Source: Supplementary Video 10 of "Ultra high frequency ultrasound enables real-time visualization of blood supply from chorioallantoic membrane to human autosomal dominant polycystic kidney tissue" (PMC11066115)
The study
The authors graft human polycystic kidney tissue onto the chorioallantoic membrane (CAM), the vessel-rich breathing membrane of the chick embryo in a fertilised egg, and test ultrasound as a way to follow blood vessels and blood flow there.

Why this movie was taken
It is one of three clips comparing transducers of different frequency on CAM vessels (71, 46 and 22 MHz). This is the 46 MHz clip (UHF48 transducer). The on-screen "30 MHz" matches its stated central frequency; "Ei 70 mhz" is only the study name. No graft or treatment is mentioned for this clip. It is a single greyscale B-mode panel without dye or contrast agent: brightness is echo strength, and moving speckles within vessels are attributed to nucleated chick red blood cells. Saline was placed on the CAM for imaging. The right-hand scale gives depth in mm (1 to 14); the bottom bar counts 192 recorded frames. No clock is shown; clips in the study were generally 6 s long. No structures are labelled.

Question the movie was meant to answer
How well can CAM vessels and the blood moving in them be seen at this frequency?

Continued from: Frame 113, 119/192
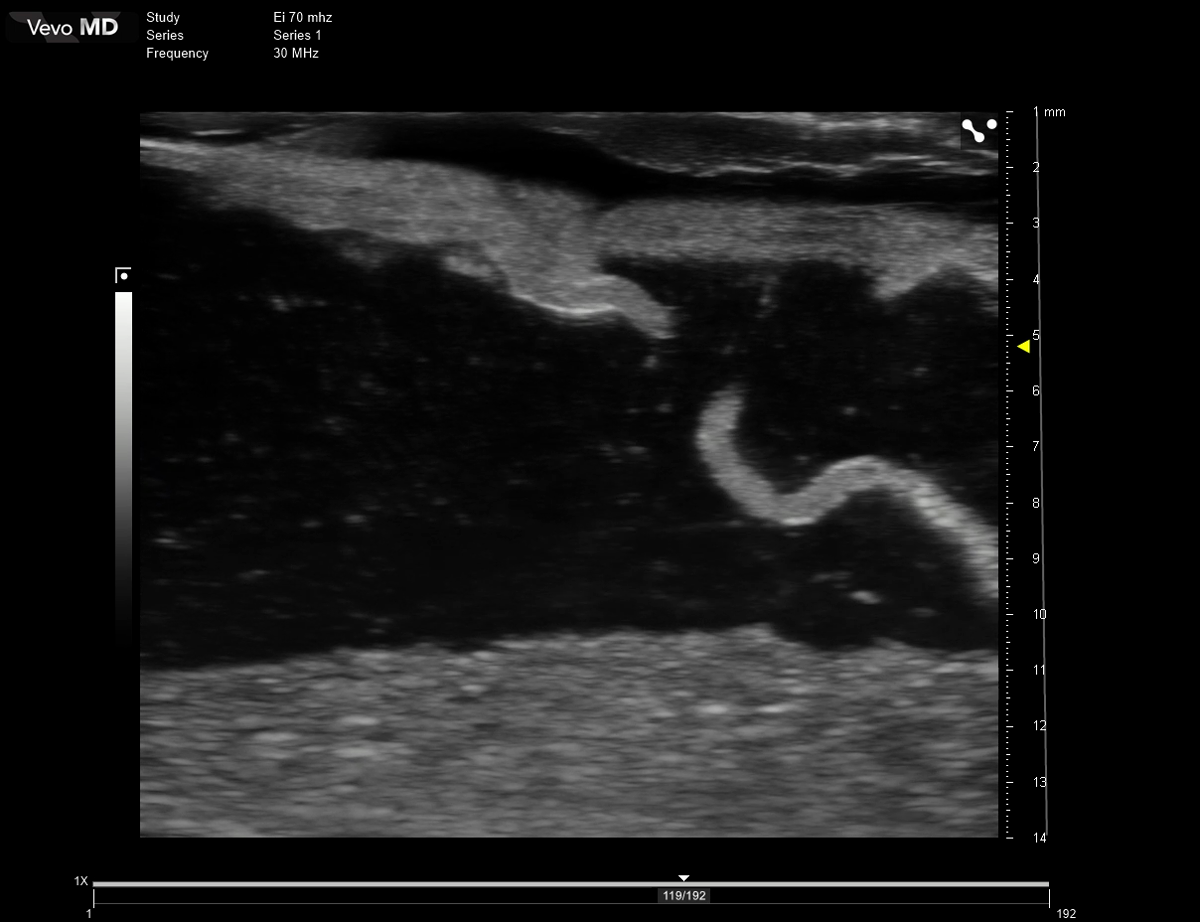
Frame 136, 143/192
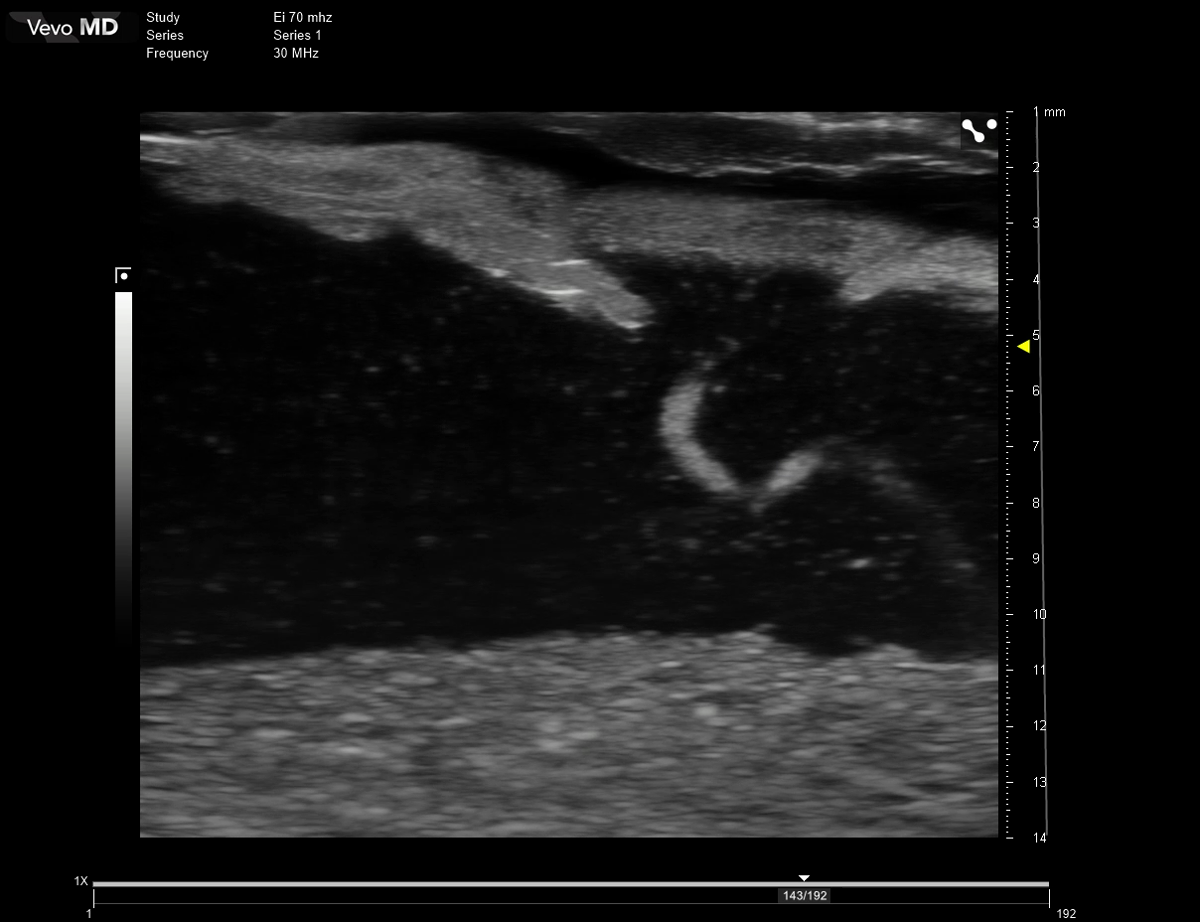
The sac's internal fold has a margin close to this imaging plane. The sheet fades by recorded frame 123, is almost gone from 127 to 132, then returns by 139 in nearly its old S-shape. Tissue cannot dissolve and rebuild in about 0.5 s (if the clip lasts 6 s), so the plane crossed the margin and came back, or the thin fold swayed out and in. The deep boundary near 10.3 mm and the overlying flap persist, so a small displacement was enough. Meanwhile the chamber's upper wall tilts: its thick end rises about 0.3 mm while the far end beyond the stalk sinks by about the same. At 143 one limb is still faint, as a partly caught edge would be. Nothing bridges flap to fold while the fold is missing, which weakens my frame 119 idea that they are one pleated wall.

Particles fill the vacated space. A bright one beneath the fold sinks steadily by about 0.3 mm from 132 to 143 (about 1 mm/s) while the boundary holds still, and others in the open chamber sink about twice as fast. Unequal speeds suit gently stirred yolk better than flow along a vessel.

By frame 137 a rounded, darker patch lies in the upper wall beside the stalk. Its edge changes speckle more from frame to frame than the wall around it, so it could be a vessel cut across, or a crease passing through the section. The superficial membrane's speckle stays fixed, and CAM blood flow remains undemonstrated.

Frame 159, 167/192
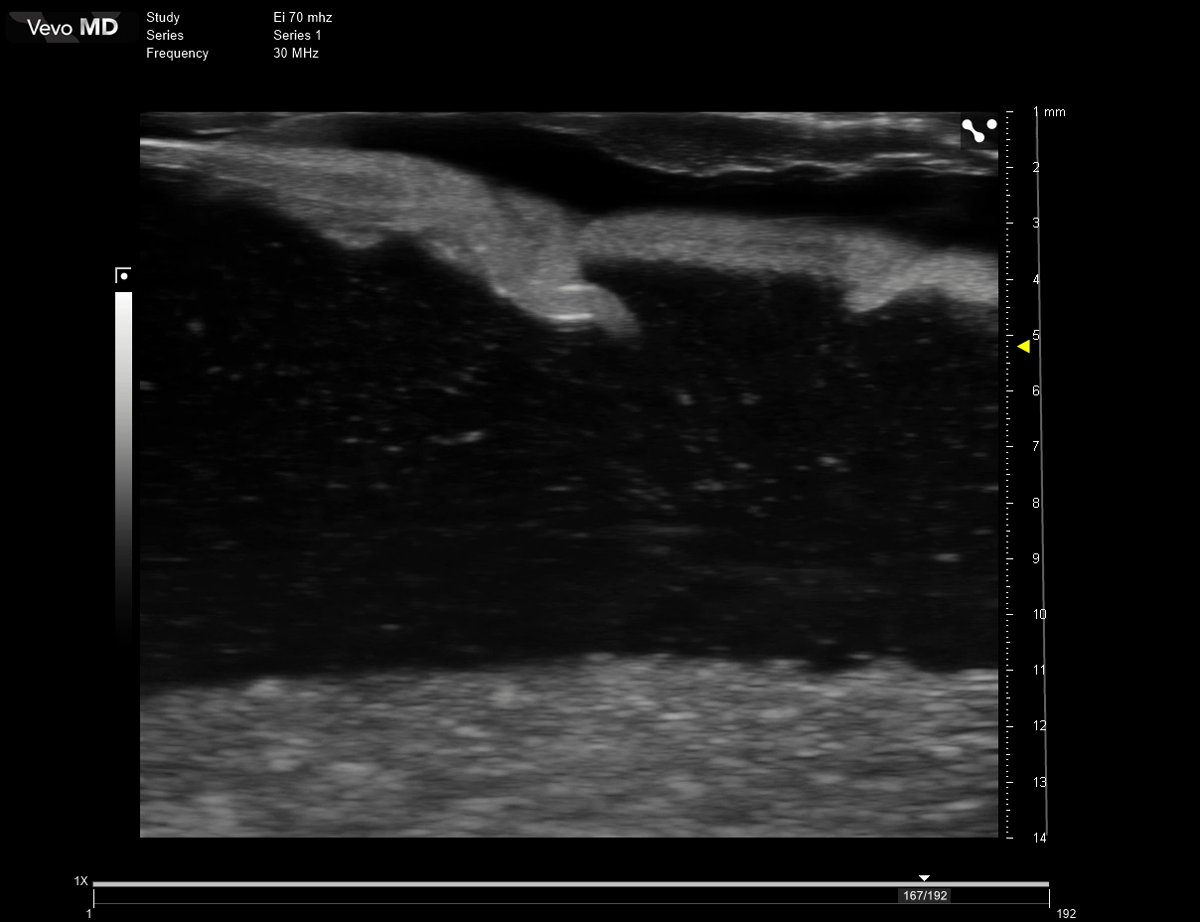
The sac's internal fold crosses the imaging plane again, then leaves it. It fills in along its whole S-shape by recorded frame 155, dims at its trough and far limb by 159, and is nearly gone by 163. The same parts were faintest on arrival, so one uneven margin probably passed in and out, strengthening my frame 143 reading. The two losses are roughly 1 s apart (if the clip lasts 6 s), far slower than a typical chick heartbeat; amniotic contraction or a rocking section could cause them, and two passes do not establish a rhythm.

The chamber's upper wall moves with these passes: beyond the stalk it rises about 0.2 to 0.3 mm as the fold returns, then drops about 0.5 mm as the fold is lost, while the superficial membrane stays near 2 mm. Around the second loss the deep boundary also sinks, by about 0.3 mm, and the flap's straight tip becomes hooked. Tissue movement and resectioning are probably mixed.

Particles sink at unequal speeds before the boundary moves much, about 0.6 to 0.8 mm/s beneath the fold but 2 to 2.5 mm/s in the open chamber, consistent with stirred yolk. CAM blood flow remains undemonstrated.

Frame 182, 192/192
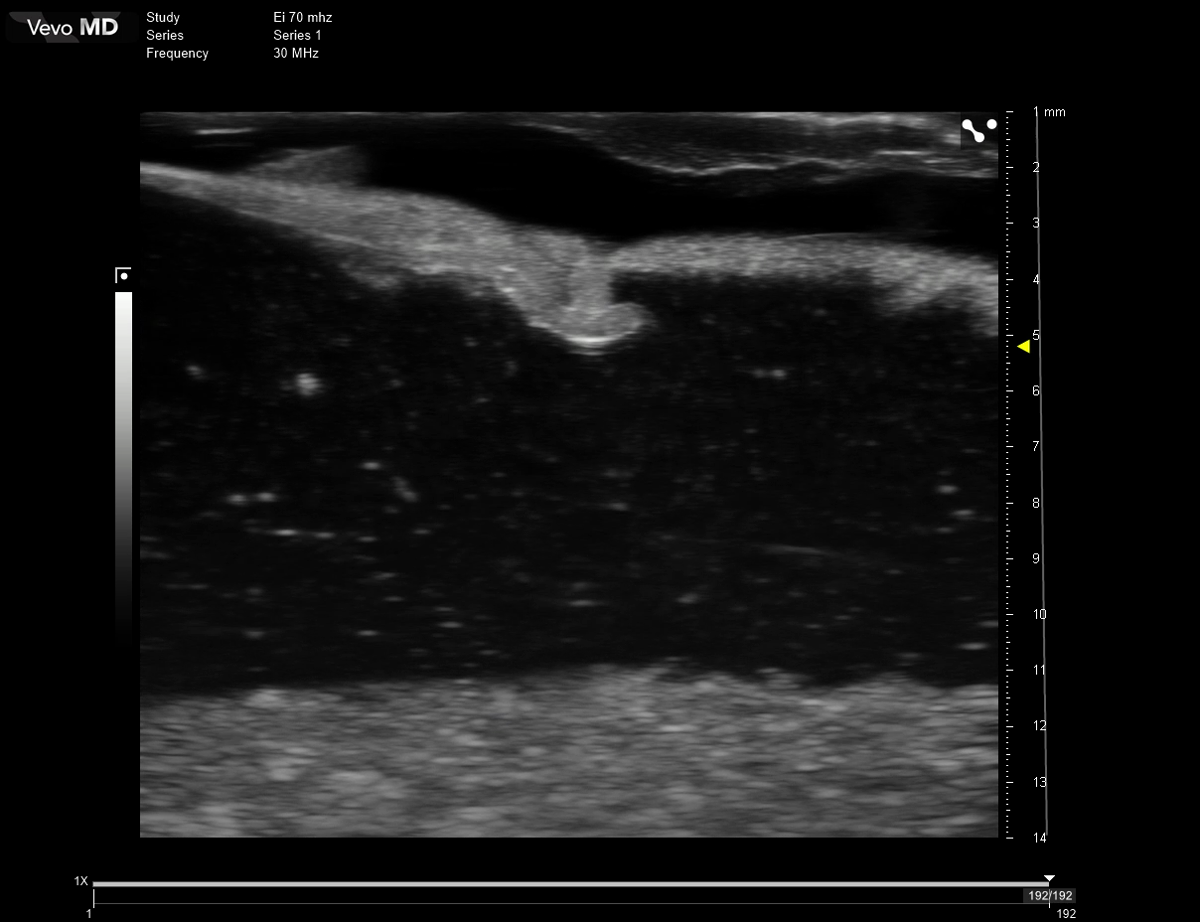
The wall of the particle-filled chamber settles away from the superficial membrane, while the fluid inside moves on its own. The wall's thick end sinks about 0.65 mm, the stalk 0.4 to 0.5 mm and the far end only about 0.1 mm, so the wall tilts as it drops. The deep boundary sinks about 0.2 mm, yet the membrane stays near 2 mm. Unequal movement argues against a simple shift of the probe or egg. The flap's hook shortens into a rounded knob by frame 172 and then holds, probably from resectioning. A dark seam then sharpens in the stalk, perhaps a crease between folded layers or a vessel: speckle along it changes faster than in most of the wall, but too faintly to trace flow.

A bright particle descends about 0.8 mm from 183 to 192 (roughly 3 mm/s if the clip lasts 6 s), while a deeper pair sinks about 0.5 mm (roughly 2 mm/s). Unequal speeds favour stirred yolk over uniform settling.

The widening echo-free gap could be saline, making the tissue below a candidate CAM; my CAM label remains uncertain. The clip resolves folds and suspended particles, but I cannot identify blood flow in a vessel.

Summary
The chick embryo exchanges gas through its CAM vessels and absorbs yolk through a vascular yolk sac with villus-like folds (PMC4246430). Echoes here probably come from membranes, embryonic tissue and suspended particles, but none is labelled. Times assume a 6 s clip.

Until about frame 71 (2.2 s), the plane crosses different levels of these tissues. It leaves the opening level at frames 12–15, rests at another from about 20 to 34, comes back close to the opening one around 38–42, then moves on. Structures that vanish and return, such as the lens-shaped membrane and the particle-filled compartment, show that these changes are mostly slicing and cannot be read as physiology. Embryonic movement may contribute.

From about frame 71, one wide, particle-filled chamber remains, most plausibly yolk. A thin internal fold fades and returns around frames 123–139, and again leaves by 163. Particles sink at roughly 0.5–3 mm/s from about frame 64 onward, at unequal speeds. Between frames 95 and 192 the chamber's upper wall rocks and then sinks, mostly after 155, ending about 0.3 to 1.0 mm deeper along its length; the deep boundary drops about 0.7 mm, while the superficial membrane stays near 2 mm.

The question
The movie answers partly. This probe shows layered membranes, folds and single echogenic particles down to about 10 mm (frames 15, 95 and 192), with echo-dense material, either tissue or dense yolk, to 14 mm. The lens-shaped compartment at frame 1 is probably not a perfused vessel: its speckle stays fixed while particles in nearby fluid rearrange, and it is far larger than the 0.3–0.5 mm CAM vessels the authors mark in another clip. Better candidates lie in the chamber's upper wall: a dark slit around frames 76–86, a rounded patch around 137–148 and a seam after 180, where speckle changes faster than in the surrounding wall. Weak echoes or a drifting section could also do that, and none shows traceable flow.

Moving particles are clear at frames 95–111, 132–143 and 183–192, but they lie in a chamber more than 5 mm deep. The authors might read them as red cells; I find yolk likelier. So depth and anatomy are well shown, but CAM blood flow is not demonstrated. The companion clips frame the trade-off: the 71 MHz view is displayed to 7 mm and shows slits in a similar wall more sharply, and the 22 MHz view is displayed to 26 mm with coarser membranes.

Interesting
First, the chamber's particles descend at different speeds, roughly 3 mm/s against 2 mm/s at frames 183–192 and below 1 mm/s under the fold. Stirring of yolk by the embryo or contracting membranes could redistribute nutrients. I am moderately confident of the movement and less sure of its cause, since particles can cross the plane. A fixed probe with particle tracking, fluid sampling and Doppler would separate yolk from blood.

Second, the internal fold has a free-looking margin that leaves the section twice, roughly 1 s apart (frames 123–139 and 159–163), while the chamber's upper wall tilts by a few tenths of a millimetre. It could be a swaying yolk-sac fold, or a still fold under a rocking plane. Confidence is low; a locked probe, volumetric imaging and histology would test it.

Third, the echo-free gap under the superficial membrane widens from about 0.4–0.6 to 1.0–1.3 mm (frames 95–192). The tissues may separate as the embryo or amnion moves, or the plane may tilt. I am moderately sure of the widening. Labelled saline and an injected vascular contrast agent would show which layer is the CAM.

